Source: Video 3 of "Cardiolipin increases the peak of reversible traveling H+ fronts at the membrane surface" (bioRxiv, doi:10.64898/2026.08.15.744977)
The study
The authors make giant flat phospholipid membranes on plasma-treated glass by fusing small lipid vesicles, using phosphatidylcholine (PC) alone or PC with 20% cardiolipin. There are no cells. They follow pH at the membrane surface with fluorescein-DHPE, a dye attached to a lipid, whose signal falls when the surface becomes more acidic.

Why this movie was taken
It appears to belong to the membrane characterization, where a mechanical scratch is one of the checks that a proper supported lipid bilayer has formed. A single grey-scale fluorescence field is seen from an inverted microscope; brighter means more signal from the labelled membrane, and the dark oblique band in the first frame is most likely the scratch. The dye is probably fluorescein-DHPE, but this is not stated for this movie. Lipid composition, pH, frame interval and scale are not given either. The bright spots and lines are not identified in the paper.

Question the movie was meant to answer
How do the scratched zone and the membrane around it behave over time?

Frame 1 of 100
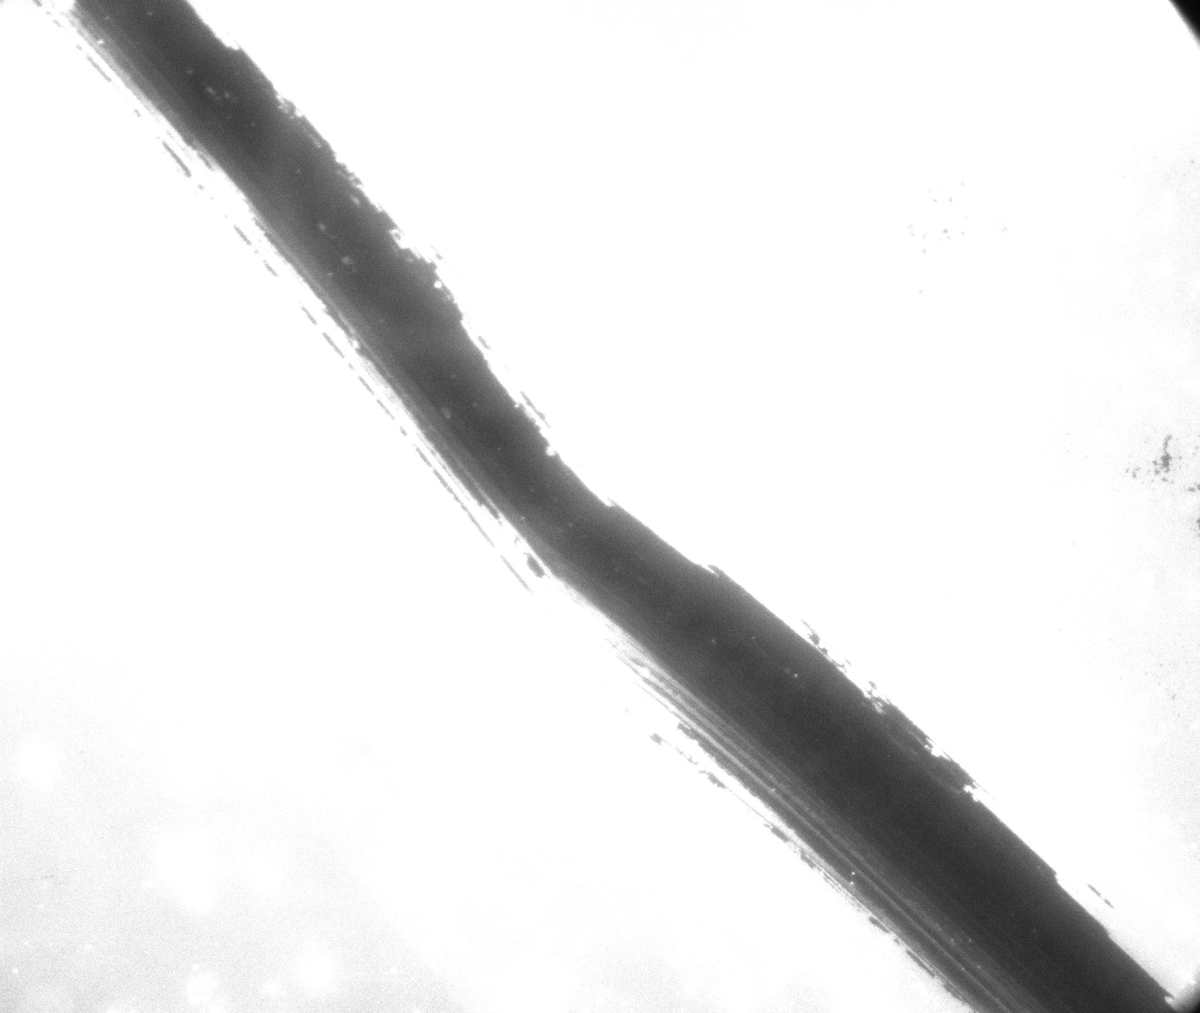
The system is a flat sheet of phospholipid on plasma-treated glass, made by fusing small vesicles and carrying a fluorescent lipid, probably fluorescein-DHPE. In such supported bilayers, two leaflets face each other through their acyl chains, and a thin water film separates the lower leaflet from the glass. That film normally lets lipids diffuse sideways, while the exposed acyl chains at a torn edge are costly, so lipids there tend to curl over into a rim. The scratch asks whether this sheet is continuous and fluid: a fluid membrane can creep or spread over the bared glass, whereas stuck vesicles or a dried film should leave the gap unchanged.

At this moment the membrane is freshly torn or not yet visibly healed. The labelled lipid is dense and continuous on both sides but nearly absent from the track, so the tool has removed the membrane down to the glass. One margin is ragged; the other breaks into thin strips parallel to the track, probably lipid left between the tool's grooves. Faint specks inside may be lipid remnants. A few small patches away from the scratch lack label, perhaps defects. The intact sheet saturates the detector, so modest changes in its dye or pH would be hidden.

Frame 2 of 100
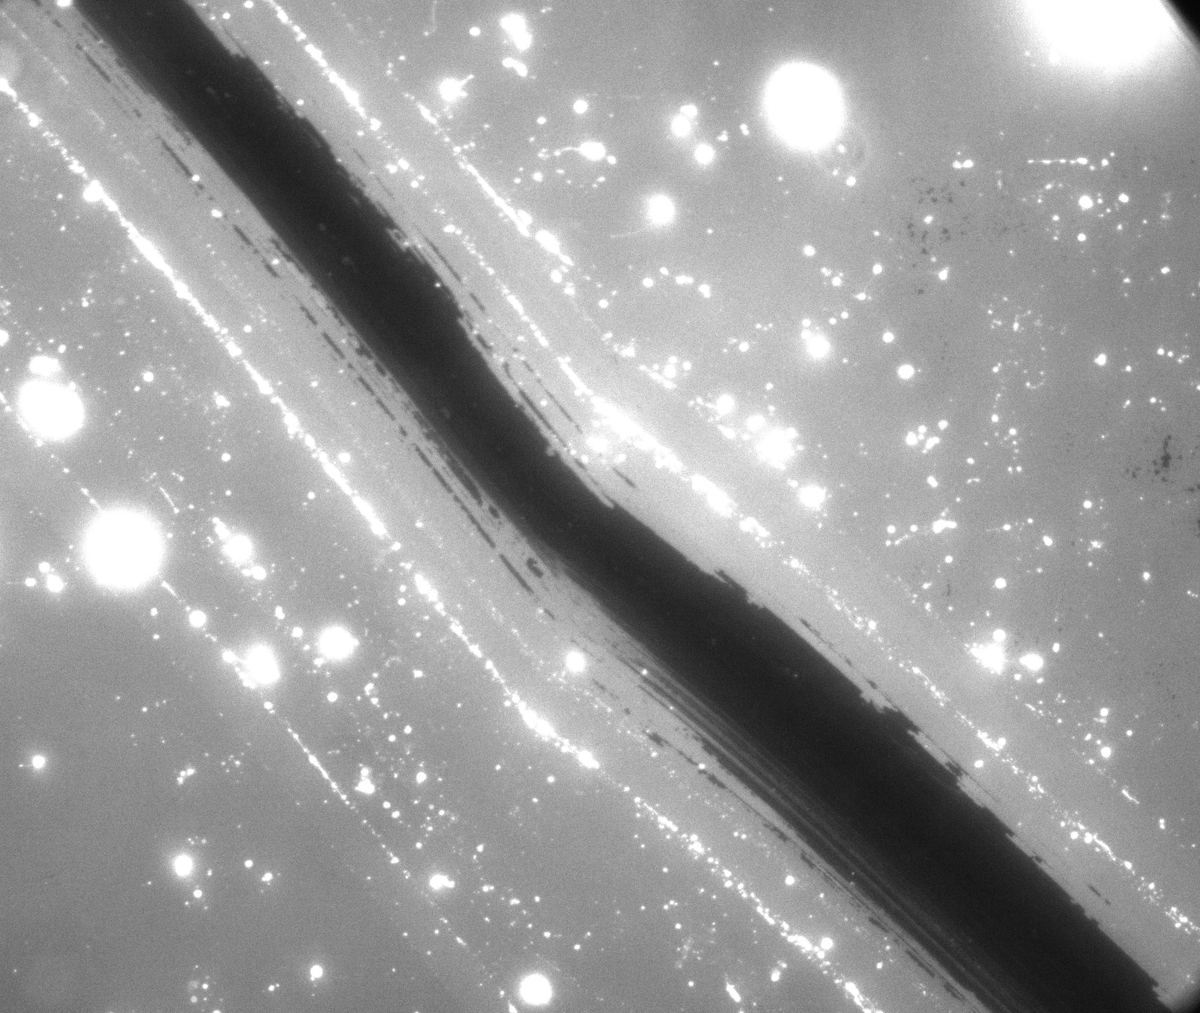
The torn membrane has probably already begun to heal on one side. Along the finely grooved margin before the bend, a partly bare stripe at the edge is now mostly covered, leaving only specks, while the opposite margin and the margins beyond the bend hardly move. The drop in signal is probably a change in exposure or display rather than acidification or bleaching, because sheet and track dim together in a single step. That is not decisive, since light reaching the track probably strays from the sheet, and the earlier saturation makes small edge shifts uncertain.

With most of the sheet no longer saturated, it shows a fairly even lipid layer carrying many brighter deposits, probably present before but hidden. The round ones may be unfused or multilamellar vesicles, and the short threads lipid tubules; the paper identifies neither. Beaded lines follow the scratch on both sides, including its bend, so the tool probably helped form them by pushing lipid into ridges. They could also mark an earlier, wider tear, with the slightly brighter membrane inside them having spread inward before recording, but stray light from the deposits could brighten that zone too. Continuity does not by itself prove that lipids diffuse freely.

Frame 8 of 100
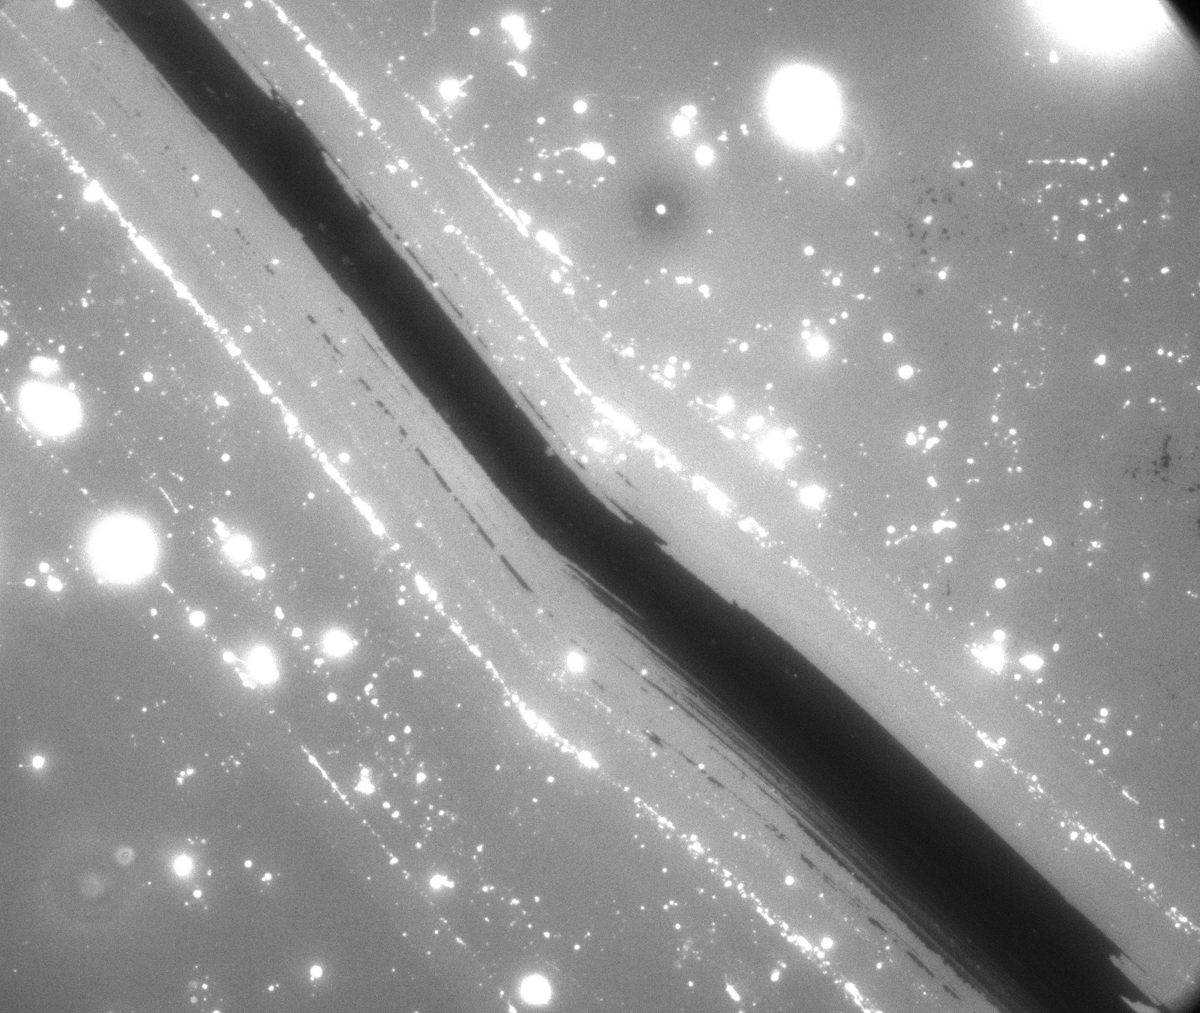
The membrane is now healing: both torn edges creep over the bared glass without a visible jump, fastest at first and then slowing, and the gap loses roughly a sixth to a third of its width along most of its length. The front stays sharp, with membrane of similar signal behind it, so a cohesive sheet is advancing rather than single lipids leaking out. The deposits beside the track barely move, so the sheet slides past them. Adhesion to hydrophilic glass probably drives the spreading, and this fluid behaviour argues against stuck vesicles or a dried film. Slowing would be expected if drag grows as more sheet must move, or if the edges reach glass that is harder to wet.

The many slits that close probably fill in the same way; those that persist may be pinned by grooves or debris.

New area needs lipid. One bright deposit abruptly collapses to a small spot and loses its tail, leaving a dim halo, and part of a beaded line fades. These may be reservoirs feeding the sheet, though the halo could also be local dye dilution or acidification.

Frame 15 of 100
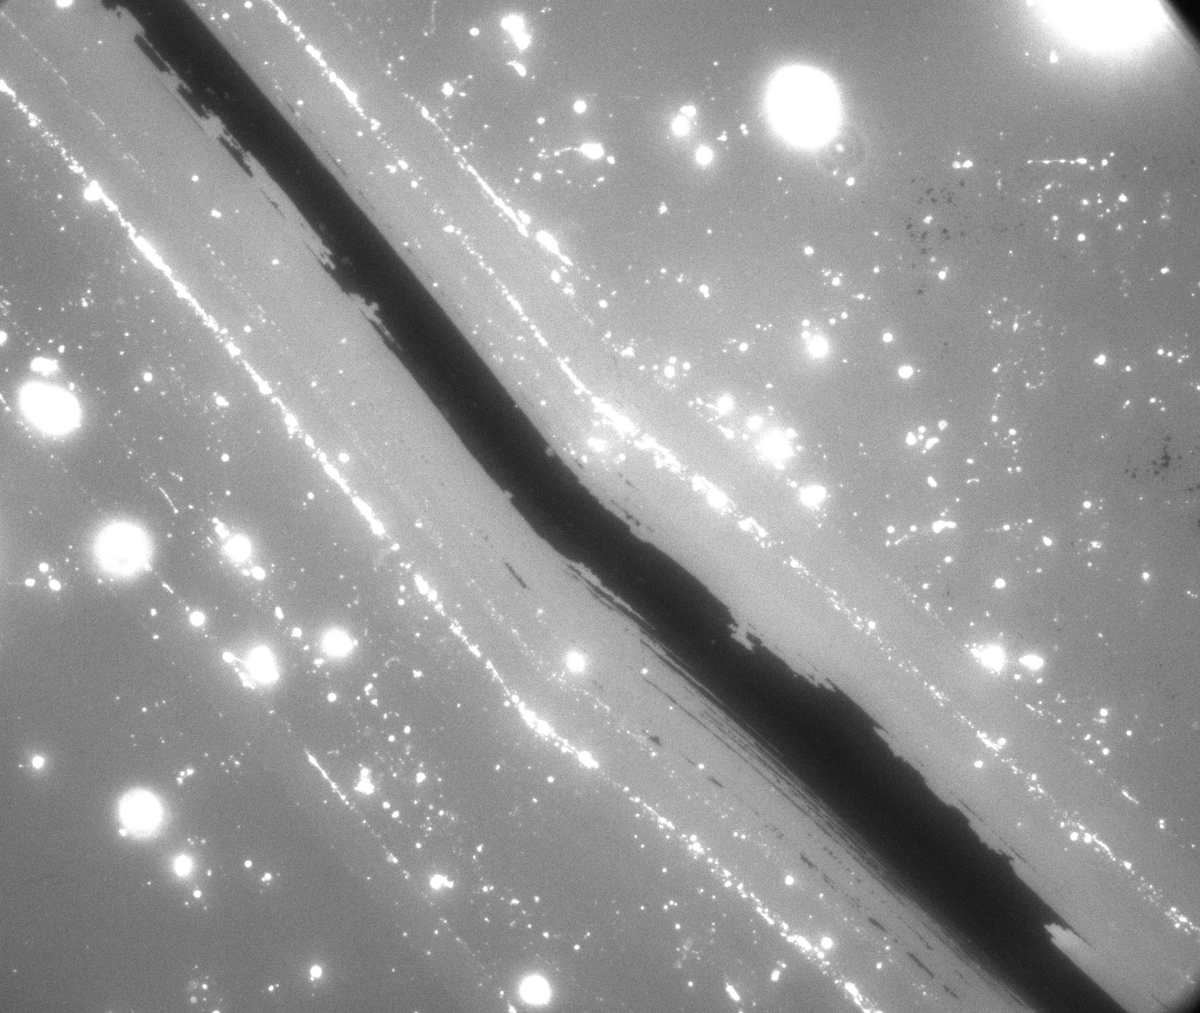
The membrane keeps healing, but its front now meets resistance. The gap loses roughly a further seventh to a third of its width in many places and hardly any on the approach to the bend. Stretches of both margins that were smooth have become stepped, with bare notches lengthened along the scratch. Probably tool grooves or residue pin the edge locally while neighbouring membrane wets cleaner glass and moves on. Because the steps build up gradually while the sheet advances, a new tear is unlikely. Most of the isolated slits on the finely grooved side have filled, though some remain.

The dim halo around the collapsed deposit more than doubles in width as it grows shallower, and merges into the sheet within a few frames. Such outward spreading is what lateral mixing of labelled lipid would give, which fits a fluid sheet, but a pH change spreading away would look similar. A second deposit beside the outer beaded line also shrinks and leaves a weaker, brief dim patch, perhaps giving lipid to the sheet.

Far from the scratch, a faint, ringed object drifts and becomes a bright sphere, probably a floating vesicle settling onto the membrane.

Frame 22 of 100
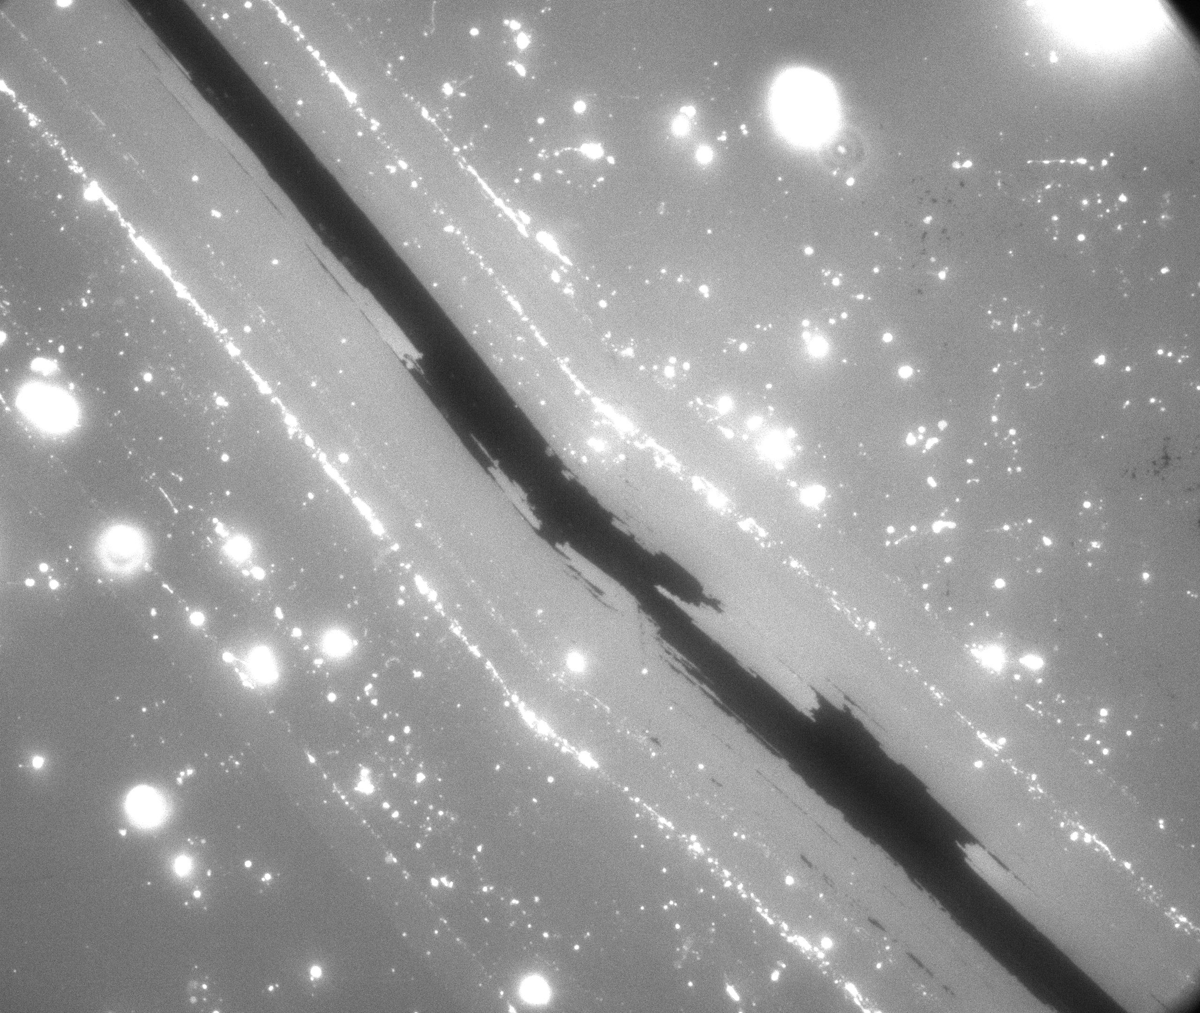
The membrane goes on covering the bared glass, and much of this advance now runs along the scratch. On the margin away from the finely grooved side, a small ragged outgrowth becomes a broad tongue that lengthens both ways along the track. It roughly halves the gap there and leaves a finger of bare glass at one end and a notch at the other. Farther along, another step travels along the scratch, and steps on the opposite margin do the same. This refines the earlier picture of pinning: grooves probably resist crossing, but once the sheet breaches one, it wets the lane beyond sideways. Residue arranged in lanes would act similarly.

Many fine slits fill, while others remain stranded. The front stays sharp and the gap unbridged. A lipid thread outside the beaded line largely disappears, perhaps incorporated into the sheet, though detachment is possible and its distance from the edge leaves any feeding role unproven.

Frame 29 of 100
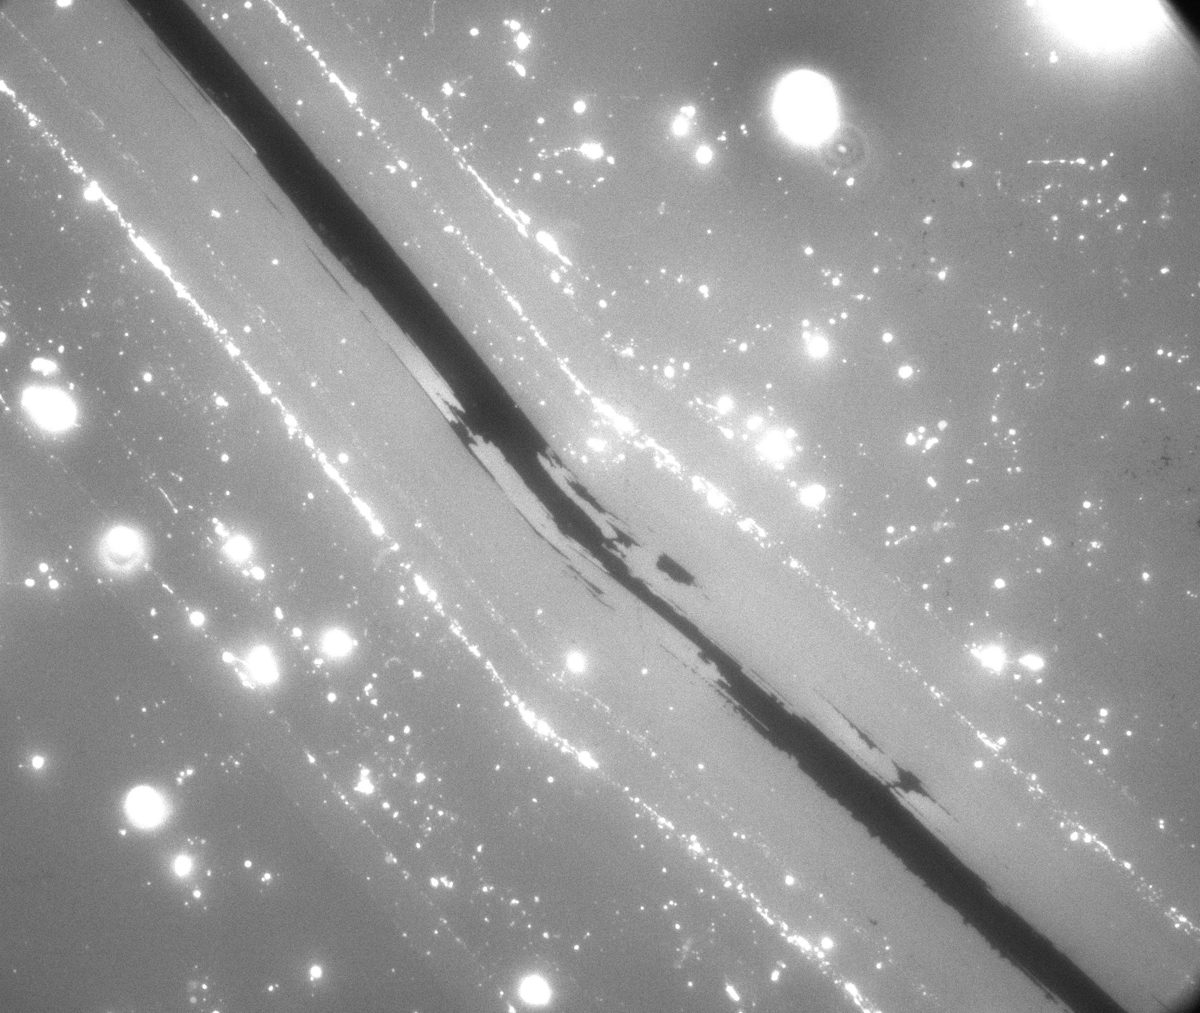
The membrane now heals mainly by lengthening and linking its advancing tongues, while straight crossing has nearly stalled in places. On the margin away from the fine grooves, the tongue beside the bare finger joins the sheet on the far side, isolating a patch of glass that then shrinks. Farther along, two tongues grow toward each other and meet, leaving only ragged remnants of a wide bay. No seam shows where edges met, which fits fusion into one sheet, since joining removes costly exposed edge; in other work, neighbouring lipid patches on hydrophilic supports also merge spontaneously [PMC9097520]. A shrinking enclosed hole is what edge tension and adhesion would both favour.

Steps also run along the grooved margin, supporting lane-by-lane wetting, and most stranded slits fill. The main gap stays unbridged. It is narrowest past the bend, still narrowing at the end beyond it, and unchanged in width over much of the end before the bend.

The newest strips look slightly brighter than the older sheet, refining my earlier "similar signal". Spreading may dilute the dye and relieve self-quenching, or fresh membrane may be less bleached or less acidic at its surface; this movie cannot distinguish these.

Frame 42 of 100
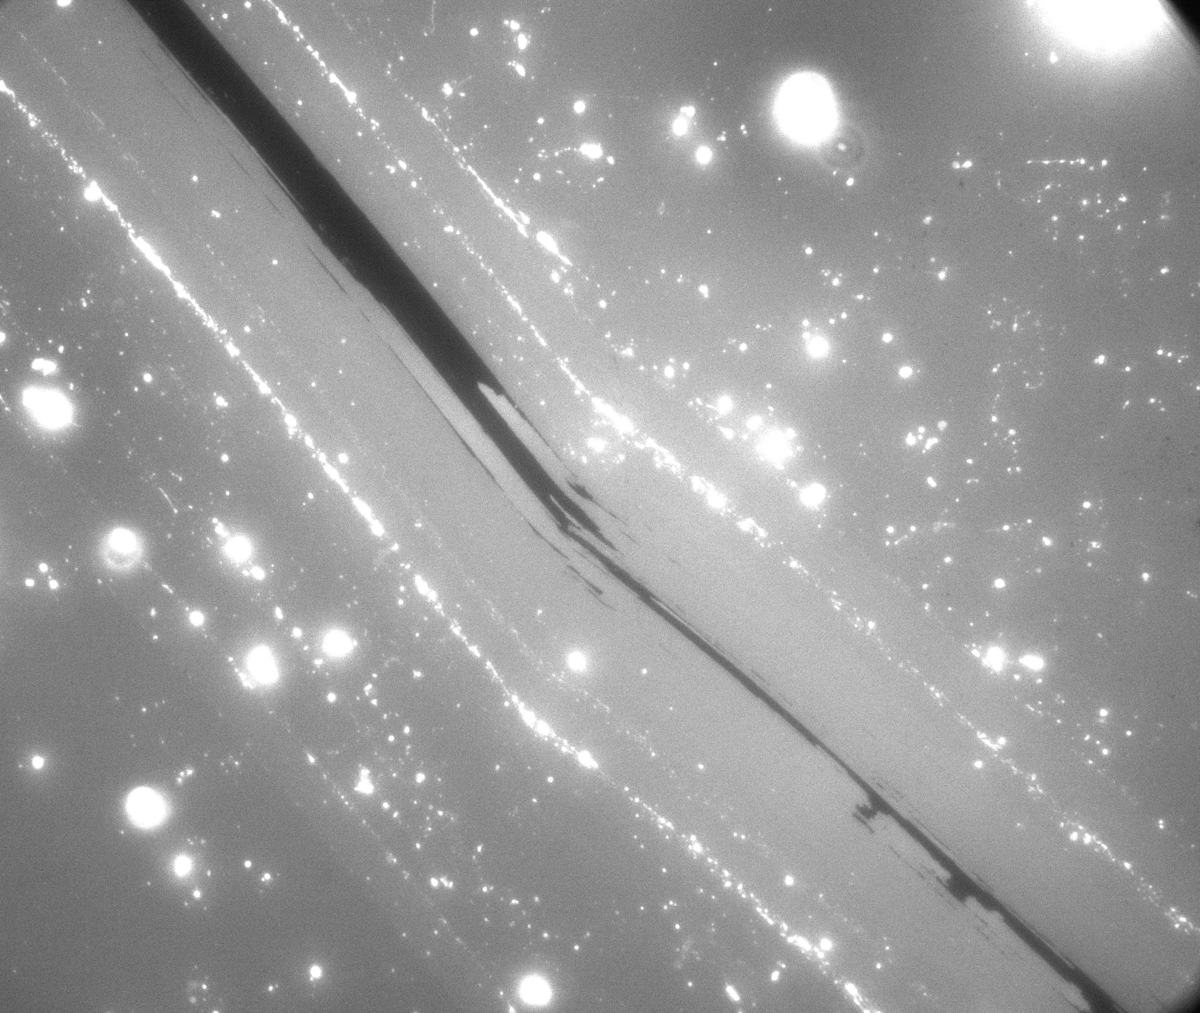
The membrane now covers most of the far half of the scratch, mainly by steps running lengthwise along its margins. On the finely grooved side, one step sweeps steadily away from the bend and leaves a lane a few times narrower than the gap ahead of it. That lane then barely narrows, so the sheet wets along the track far faster than across it. This strengthens lane-by-lane wetting: the last lane is probably a deeper groove or a line of residue. Its greyer look may be blur from both edges rather than partial coverage.

The enclosed glass patch and the remnants of the wide bay disappear without a visible seam, completing those fusions. Near the bend, the bare finger also fills down to a thin slit, while a tongue on the opposite margin grows back toward the wide end. That end hardly closes, perhaps because no step has reached it yet. A shortage of lipid seems less likely, since the sheet keeps advancing elsewhere.

